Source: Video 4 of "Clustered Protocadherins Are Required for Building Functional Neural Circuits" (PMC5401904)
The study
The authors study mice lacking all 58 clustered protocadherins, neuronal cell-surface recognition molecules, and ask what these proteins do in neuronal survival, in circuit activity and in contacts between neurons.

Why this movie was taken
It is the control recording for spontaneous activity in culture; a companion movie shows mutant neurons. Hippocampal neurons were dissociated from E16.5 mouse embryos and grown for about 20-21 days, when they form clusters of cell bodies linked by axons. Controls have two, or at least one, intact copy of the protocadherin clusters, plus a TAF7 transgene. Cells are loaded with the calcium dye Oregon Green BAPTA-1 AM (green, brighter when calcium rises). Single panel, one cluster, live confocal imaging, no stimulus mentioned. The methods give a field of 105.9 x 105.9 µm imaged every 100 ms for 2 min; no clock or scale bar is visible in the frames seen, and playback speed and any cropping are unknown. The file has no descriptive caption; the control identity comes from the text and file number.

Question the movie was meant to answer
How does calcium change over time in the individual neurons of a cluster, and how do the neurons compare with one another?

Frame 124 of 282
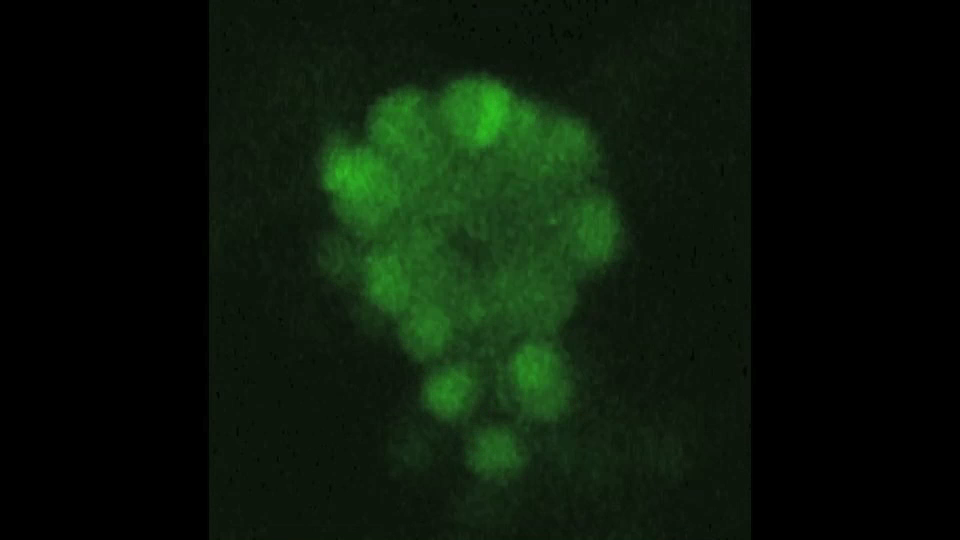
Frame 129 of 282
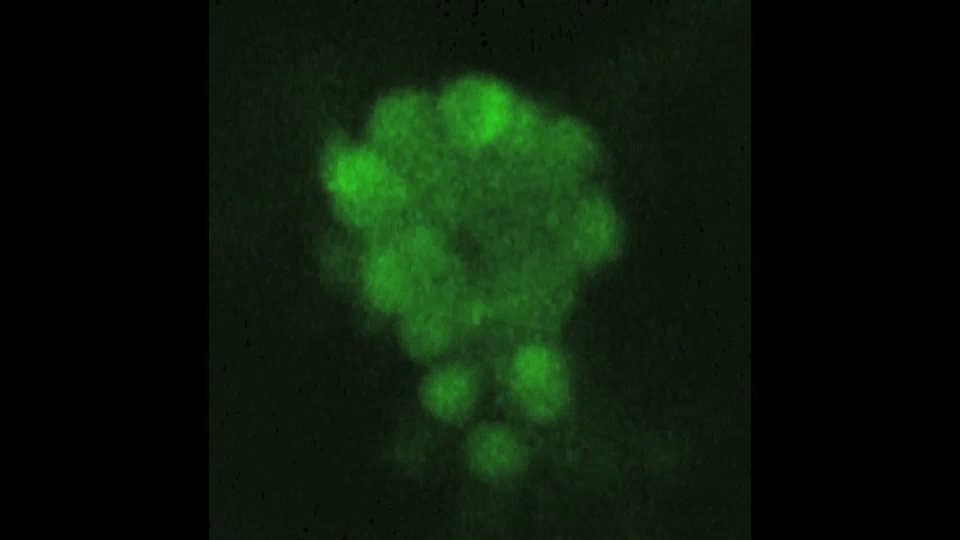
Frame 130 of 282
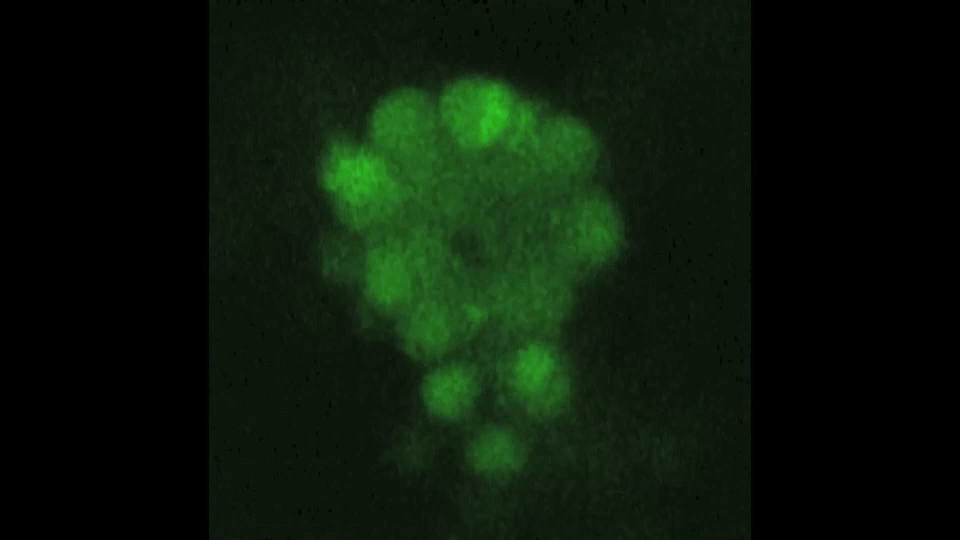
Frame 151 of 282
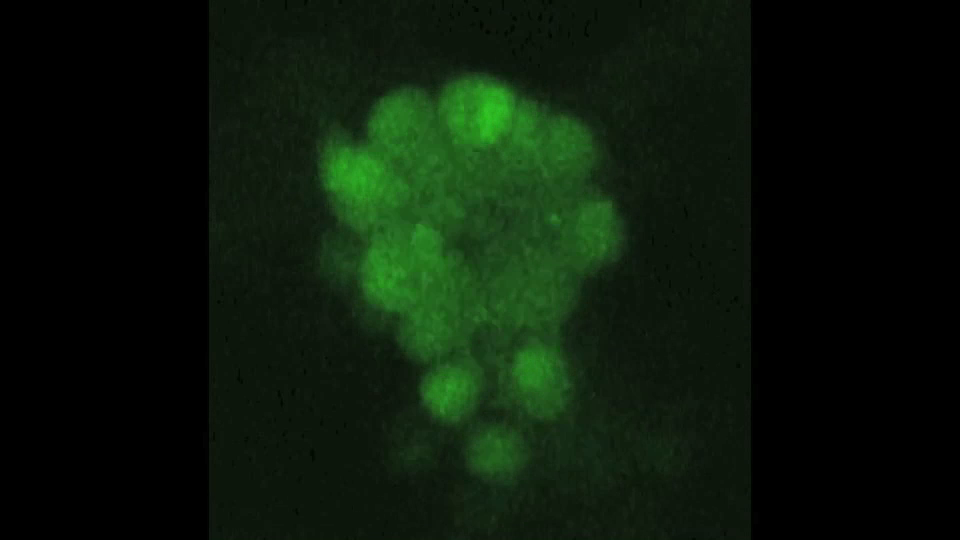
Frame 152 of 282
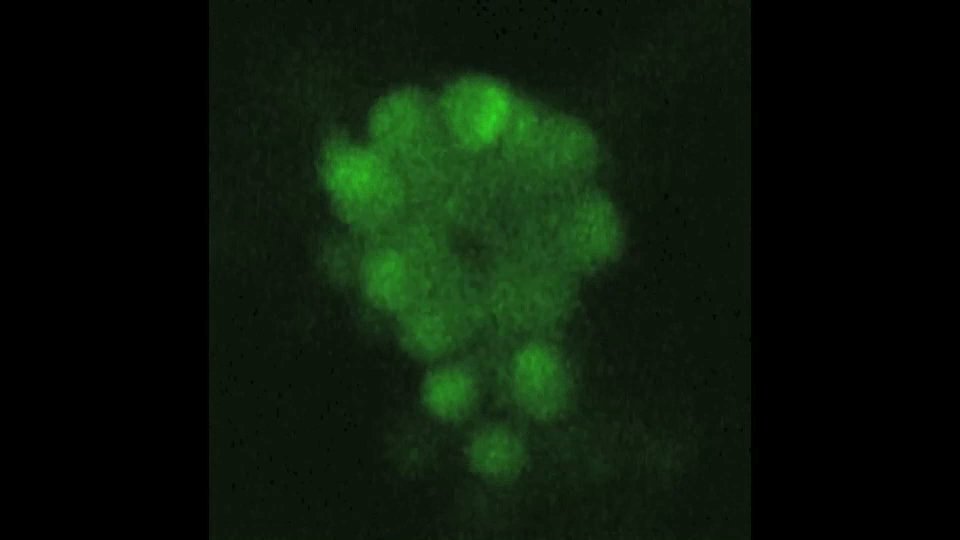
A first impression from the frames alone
The flank pair often fires two to four frames after another group, a possible delayed relay or rebound. In the notes, events elsewhere in the cluster precede the pair by a similar short lag: flank neuron 104 then pair 107; farthest and right narrow-end cells 166 then pair 169; flank neuron 195 then a weak pair rise 197; flank and narrow-end cells 220 then pair 223; soma below the pair and farthest narrow-end cell 250 then pair 254. The notes treated these as groups taking turns or as excitation building up. The repeated order could instead mean a directed interaction: the pair is inhibited during the first event and fires on rebound, or is reached through slow or polysynaptic excitation. One case runs the other way (178 then 182), 129 and 226 are joint, and 212 has no close leader, so chance in a busy recording is a real alternative. Event times are measured; direction is inference.

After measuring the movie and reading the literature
Two neurons sometimes fire after their neighbours
In one small clump of cultured mouse hippocampal neurons, two adjoining cells had a neighbour firing two to four frames earlier in 8 of their 14 events and two to four frames later in 3 of 14, a lean that is not significant once other possible delays and leading cells are allowed for.

The decisive tests, a second control recording and stimulation with and without a GABA-A blocker, cannot be run here. No corrected test of the lead reaches 0.05. What follows concerns one cluster in one movie.

A ring-shaped cluster of control hippocampal neurons shows brief calcium rises in changing subsets of cells. The first reader noticed that two adjoining cells on the left flank often light up shortly after other cells, and wondered about a relay or a rebound from inhibition.

The events are real. Every quoted event is a clear transient in extracted traces except the pair's weak rise at 197. The recording, frames 58-282, has no duplicated or spliced frames. The two cells rise together, r about 0.8.

The order is a tendency. Of 14 pair events, 8 have a leader two to four frames before, 3 have one two to four frames after, and 5 coincide with a leader. Of 23 leader frames, 15 are not followed. About 4 leads are expected from shifted trains, pointwise p 0.005-0.01, but the delay and the leaders were picked by looking. Allowing for other delays gives p 0.065-0.305 over six threshold settings; allowing for other leaders too gives 0.10-0.26. Permuting group labels over fixed event times gives 0.17. The pair also follows itself by three to five frames in 5 of 13 intervals, so this spacing does not require a leader.

Some results favour the reader. The lean has the same sign at every threshold and in both halves; asymmetry at the chosen lag is nominally 0.01-0.02 at every threshold; four leads were not on the reader's list; and the farthest narrow-end cell precedes the pair in 3 of its 4 events. Fourteen events give little power, so a weak bias is not excluded.

Mechanism is untested. Transients lose about two thirds of their height per frame, while the same dye decays in 0.4-0.8 s in the mutant movie, which I timed against Figure 4B. A frame is therefore probably about half a second and the lag one to two seconds, long for a direct connection; a study of clustered cultures excludes delays above 200 ms. The pair shows no dip after the leaders, though this dye reports inhibition poorly.

The mutant movie bursts nearly as one and cannot test the idea. The paper counts simultaneous responders and plots no delays; its supplements show no calcium data.

I conclude that the events are real and the directed delay is unestablished, most likely chance.

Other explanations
1. A real but weak bias toward late recruitment of the pair by slow or polysynaptic excitation within an episode (about 30%). For: 8 of 14 against 3 of 14; neFar precedes the pair in 3 of its 4 events. The paper says NBQX+APV abolished responses in both genotypes, so synaptic drive is involved, but this does not set direction. Against: 5 joint events, 15 of 23 leader frames unfollowed, no corrected significance, inferred lag of 1-2 s. 
2. Inhibition then rebound (about 5%). For: only that rebound firing exists in cultured hippocampal neurons (PMC7864958). Against: no dip after the 5 listed leaders (0.3, 0.0, 0.3 MAD at lags 0-2), although this dye is a poor reporter of inhibition; and joint firing in 5 of 14 pair events. The 6.1 MAD peak at lag 3 is circular, because those leaders were chosen for that lag. 
3. Artefact of playback, light spill or compression (about 5%). Against: no repeated frames, flat background, no spill into the pair at lag 0. For: the file seems to keep about one in five acquired frames (inferred), so order within half a second is lost and brief events can be missed.

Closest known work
PMC4154651 (opened by passages) is nearest: calcium imaging of cultures made of neuron aggregates, with activation delays used to infer directed links. Same: directed order from delays. Differs: between clusters, not cells within one; delays above 200 ms are treated as not causally connected. 
PMC3689151 (opened by passages): repeated spike sequences in hippocampal CA3 above chance, tested by label swapping; excess falls at coarser time frames. Differs: millisecond resolution, nine videos. 
PMC7864958 (opened by passages): rebound in hippocampal cultures, current steps, enhanced after TTX. 
PMC10987725 (opened by passages): drug-evoked early response of GABAergic neurons, others 12-15 s later. 
PMC3426566 and PMC6971911: search results only. 
Left as new: nothing established; only an untested slow order between cells inside one cluster.

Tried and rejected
Could not be run: stimulation, GABA-A block, the original 100 ms data, a second control cluster. 
Reading the movie as 30 frames per second like Video5: rejected, because decay to a third would then take about 0.07 s. Matching the cluster to Figure 4A for absolute time: fields do not look alike. Looking for the lag in Video5: five near-global bursts with most onsets within 0-3 kept frames and a few small events; nothing comparable. Pointwise p of 0.000-0.015 for flankBright or neFar leading: not accepted, since lag and leaders were chosen from the same data. First correction script failed and was rerun. Threshold sweep added as a last check: same sign throughout, no corrected p below 0.05.

